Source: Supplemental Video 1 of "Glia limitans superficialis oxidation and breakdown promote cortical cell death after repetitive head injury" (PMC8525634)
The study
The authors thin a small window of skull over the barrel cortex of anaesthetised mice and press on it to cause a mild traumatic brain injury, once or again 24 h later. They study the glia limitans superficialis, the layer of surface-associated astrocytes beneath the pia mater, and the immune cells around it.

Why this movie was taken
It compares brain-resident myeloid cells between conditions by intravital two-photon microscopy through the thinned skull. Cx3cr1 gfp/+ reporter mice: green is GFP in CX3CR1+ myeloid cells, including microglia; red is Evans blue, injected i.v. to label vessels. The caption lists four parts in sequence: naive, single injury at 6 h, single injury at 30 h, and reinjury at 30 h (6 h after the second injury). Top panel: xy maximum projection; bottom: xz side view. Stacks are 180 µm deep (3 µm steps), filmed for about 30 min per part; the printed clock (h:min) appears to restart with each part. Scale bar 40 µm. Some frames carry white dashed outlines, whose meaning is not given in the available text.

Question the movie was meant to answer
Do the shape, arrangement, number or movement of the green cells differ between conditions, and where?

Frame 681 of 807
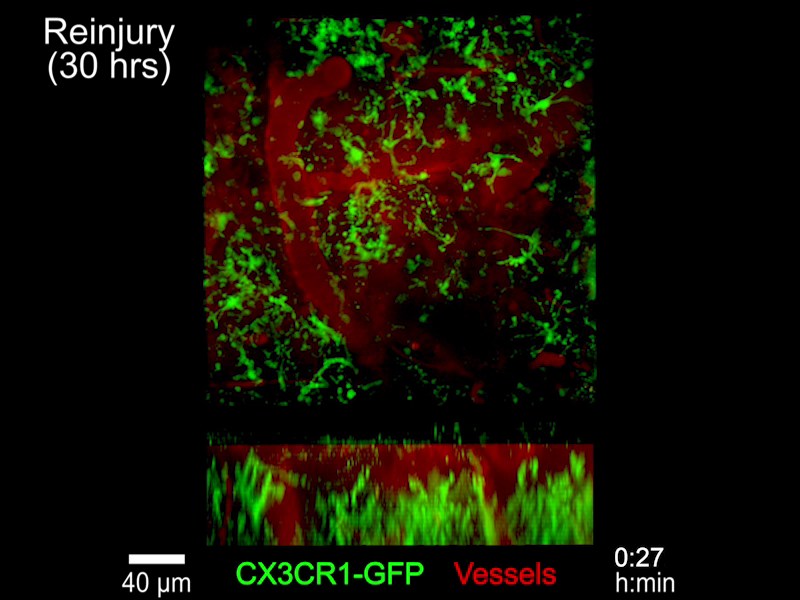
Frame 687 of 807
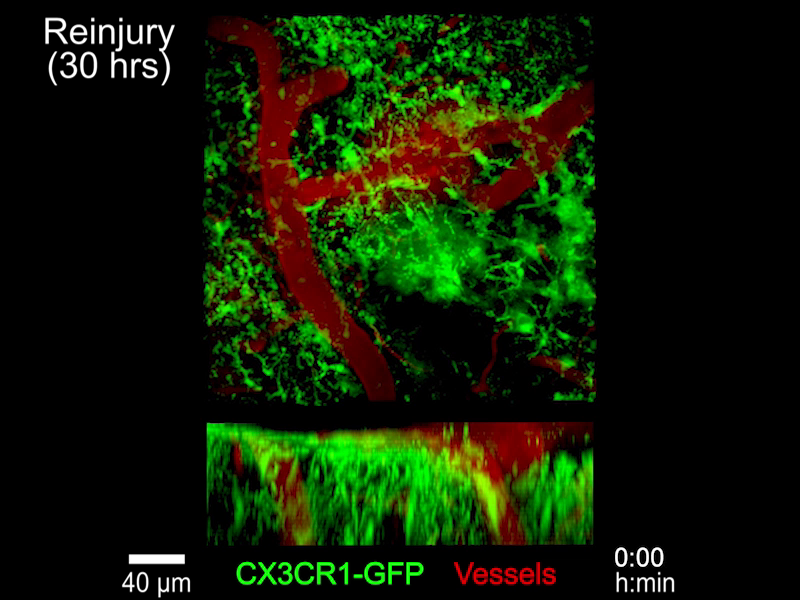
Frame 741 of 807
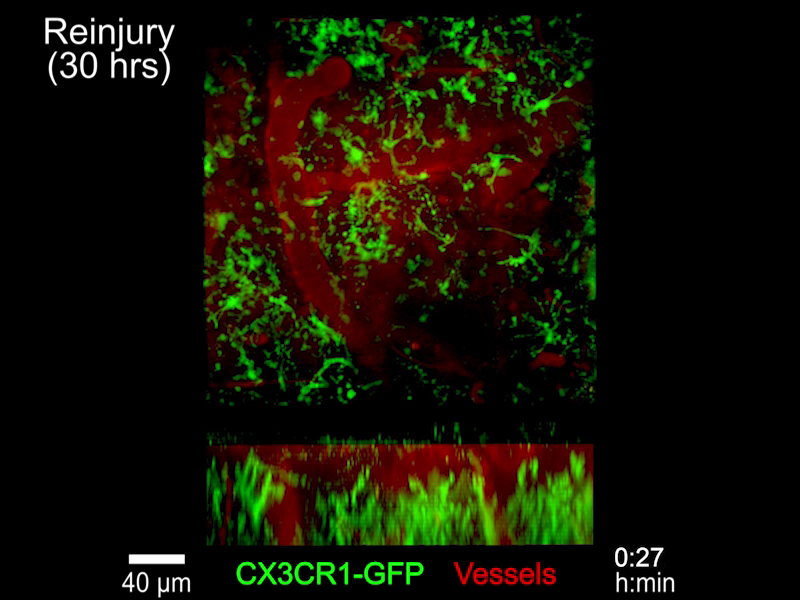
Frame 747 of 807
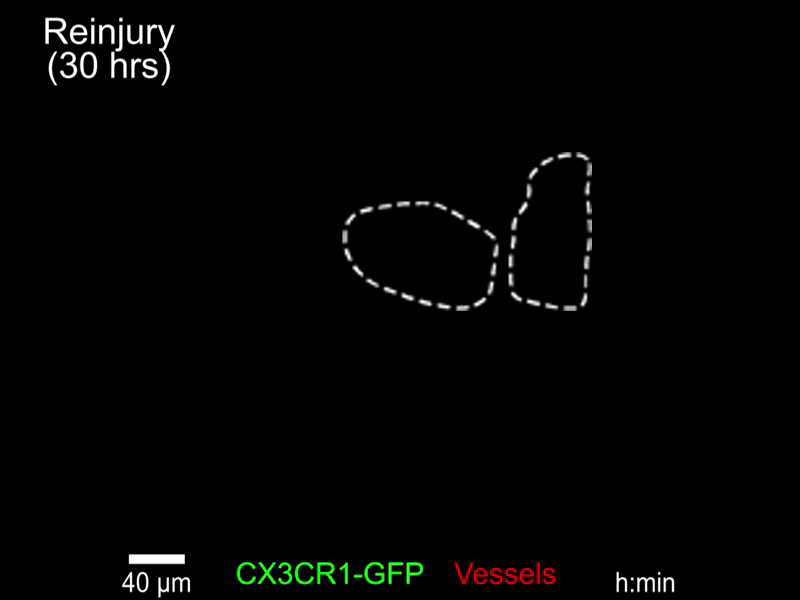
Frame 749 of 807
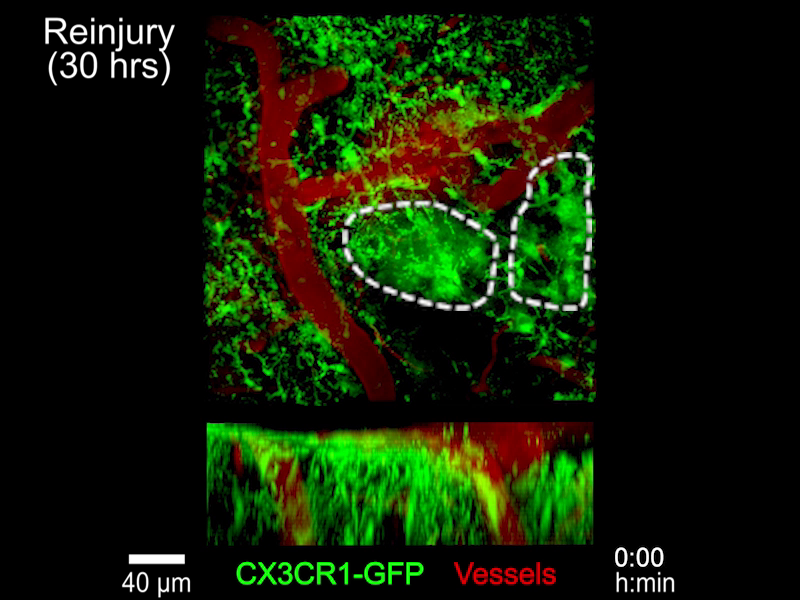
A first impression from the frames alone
Evans blue spreads locally where the surface GFP is being lost. Frames show dye sharply confined to vessels at 0:00, then a diffuse haze beside the vein that creeps across the veil area and continues after sinking has nearly stopped. The notes' same-depth comparison found a local rise beneath the patch but level signal on either side. Evans blue binds albumin, so extravascular signal can report plasma protein leakage. Inference: barrier leakage and failure of the overlying myeloid sheet could be linked, in either order. Meningeal dye glowing through from above remains possible.

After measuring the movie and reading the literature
Blood dye spreads from an already-leaky brain vessel
In one reinjured mouse, blood-borne dye spread over about half an hour from an already leaky surface vessel into its surroundings, mostly after the nearby green immune-cell signal had faded, but half of the area that lost that signal never received dye and no causal link is shown.

The test that would settle this, depth-registered 3D data, cannot be run: the movie holds only two maximum projections of one field in one mouse. The proposed link between dye spread and loss of the surface myeloid sheet also came out badly. Of 53 veil grid cells that lost half their GFP, 27 received no dye by 27 minutes; in the right veil only 3 of 21 did; and the times of GFP loss and dye arrival do not correlate.

What is seen is narrower. After reinjury a green surface veil fades, most of it within about ten minutes; the authors' legend calls it GFP leaking from dying CX3CR1 cells. Red dye is not confined to vessels at the start: a halo already surrounds the cross vessel. From there and from the vein, dye advances outward over the remaining time points. It reaches part of the central veil, and also areas that had little veil.

Two artefacts inflate the picture. The tissue sinks in the stack, and from 6 minutes the red channel is cut along a flat plane. I therefore compared the side view at 27 minutes with what sinking alone predicts. In Part 4, 9 of 19 columns hold clearly more red than predicted at every sink tried; 5 are within 10 units and 3 are clearly below. The same test gives 0 of 19 in Part 3, which sinks and shows a similar xy haze after a single injury, and 0 of 18 at the haze peak in Part 2. So haze in the xy view alone is not evidence of leak, but Part 4 contains a rise that sinking does not explain. Vessel brightness is steady. Bright vessels may mask excess in several columns, in the controls too.

I conclude that extravascular dye spread from an already-leaking surface vessel is likely (75%). Whether the dye lies in cortex or in meningeal and perivascular space is open. Where both events occur, GFP half-loss precedes dye in 24 of 26 cells, by a median 12 minutes. This argues against visible dye arrival killing the veil there, but does not show that sheet loss admits dye. The authors' own depletion experiment found no change in SR101 leakage after reinjury without microglia (Fig S4D), though SR101 enters from outside.

The passages and figures I read treat Evans blue as a vessel label and do not measure its escape. Plasma tracer leaving pial vessels within minutes of repeated trauma is already known in rats (PMC6607624). What remains new is small: an unremarked instance with myeloid cells in the same field.

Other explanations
1. Sinking plus pre-existing meningeal dye only (about 20%). For: 9-27 px sinking after 6 min, the red clip, 5 of 19 columns within 10 of prediction and others below it; Part 3's xy haze with 0 of 19 excess shows how sinking alone can look. Against: 9 of 19 columns exceed it at every sink tried.
2. Failure of the myeloid sheet lets dye through (about 10%). For: GFP loss precedes dye in 24 of 26 cells where both occur; at 30-60 px from the source veil cells end at 22.0 (23 cells) against 10.5 (52 non-veil cells). Against: 27 of 53 cells that lost GFP got no dye; right veil 3 of 21; no timing correlation (rho 0.07); near the source veil and non-veil are equal (27.6, 26.3); microglia depletion does not change SR101 leakage after reinjury (Fig S4D, ns).
3. Dye leak first, killing the cells (about 5%). Against: dye first in only 2 of 26 cells. A leak before filming began remains possible, since the halo exists at 0:00.
4. Blur or detector gain (about 5%). Against: steady vein, sharp lower edge of the surface layer at 0:00.
5. Imaging damage or unbound dye accumulating after injection: compatible with the spread, could not be tested.

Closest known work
Nearest opened: PMC6607624, repeated blast in rats, live 5-min imaging of i.v. dextran leaking from pial microvessels into brain (40 kDa significantly, 150 kDa not). Same: plasma tracer escaping near pial vessels within minutes of repeated trauma. Left as new: mouse focal compression, half an hour of 3D follow-up, and myeloid GFP in the same field with its order relative to dye (24 of 26 cells, one field).
PMC8525634 (source, opened in passages): same experiment; SR101 entry and microglial death, no Evans blue time course found.
PMC4449023 (opened in passages): Evans blue leakage after blast in rat brain slices at 24 h, not live.
PMC7077429 (opened in passages): two-photon mTBI, spasm and microthrombosis; no dye-leak measurement in the passages returned.
Abstract only: PMC7971015 (pial tracer leak after single blast), PMC7592567 (microglial depletion raises hypoxic vascular leak).
PMC3930079 could not be opened.

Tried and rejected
Field-mean red (red clip at 699) and fixed-depth red (sinking) were rejected as measures. Four wide bands for the shift test suggested an excess in columns 300-400 with left and right near prediction; 20-px columns replace this: excess in 9 of 19, including some left and right columns, and deficits in others, so the wide bands averaged over opposite signs. The first lag calculation returned nan and counted 25 of 58 cells reached, because it dropped cells already above 20 at 3 min; a check replaces it with 28 of 58 (26 also lost half their GFP). Field correlations of dye with GFP (rho 0.25; 0.30 within 60 px) are not used as proof because neighbouring cells are dependent. Movies 2 and 3: different reporter, red rises in some parts and falls in others; they neither support nor refute. The file opened as s187 displays vehicle/GSH parts, contrary to the caption order. Could not be run: true 3D depth registration, since only projections exist; localisation to parenchyma; replication.

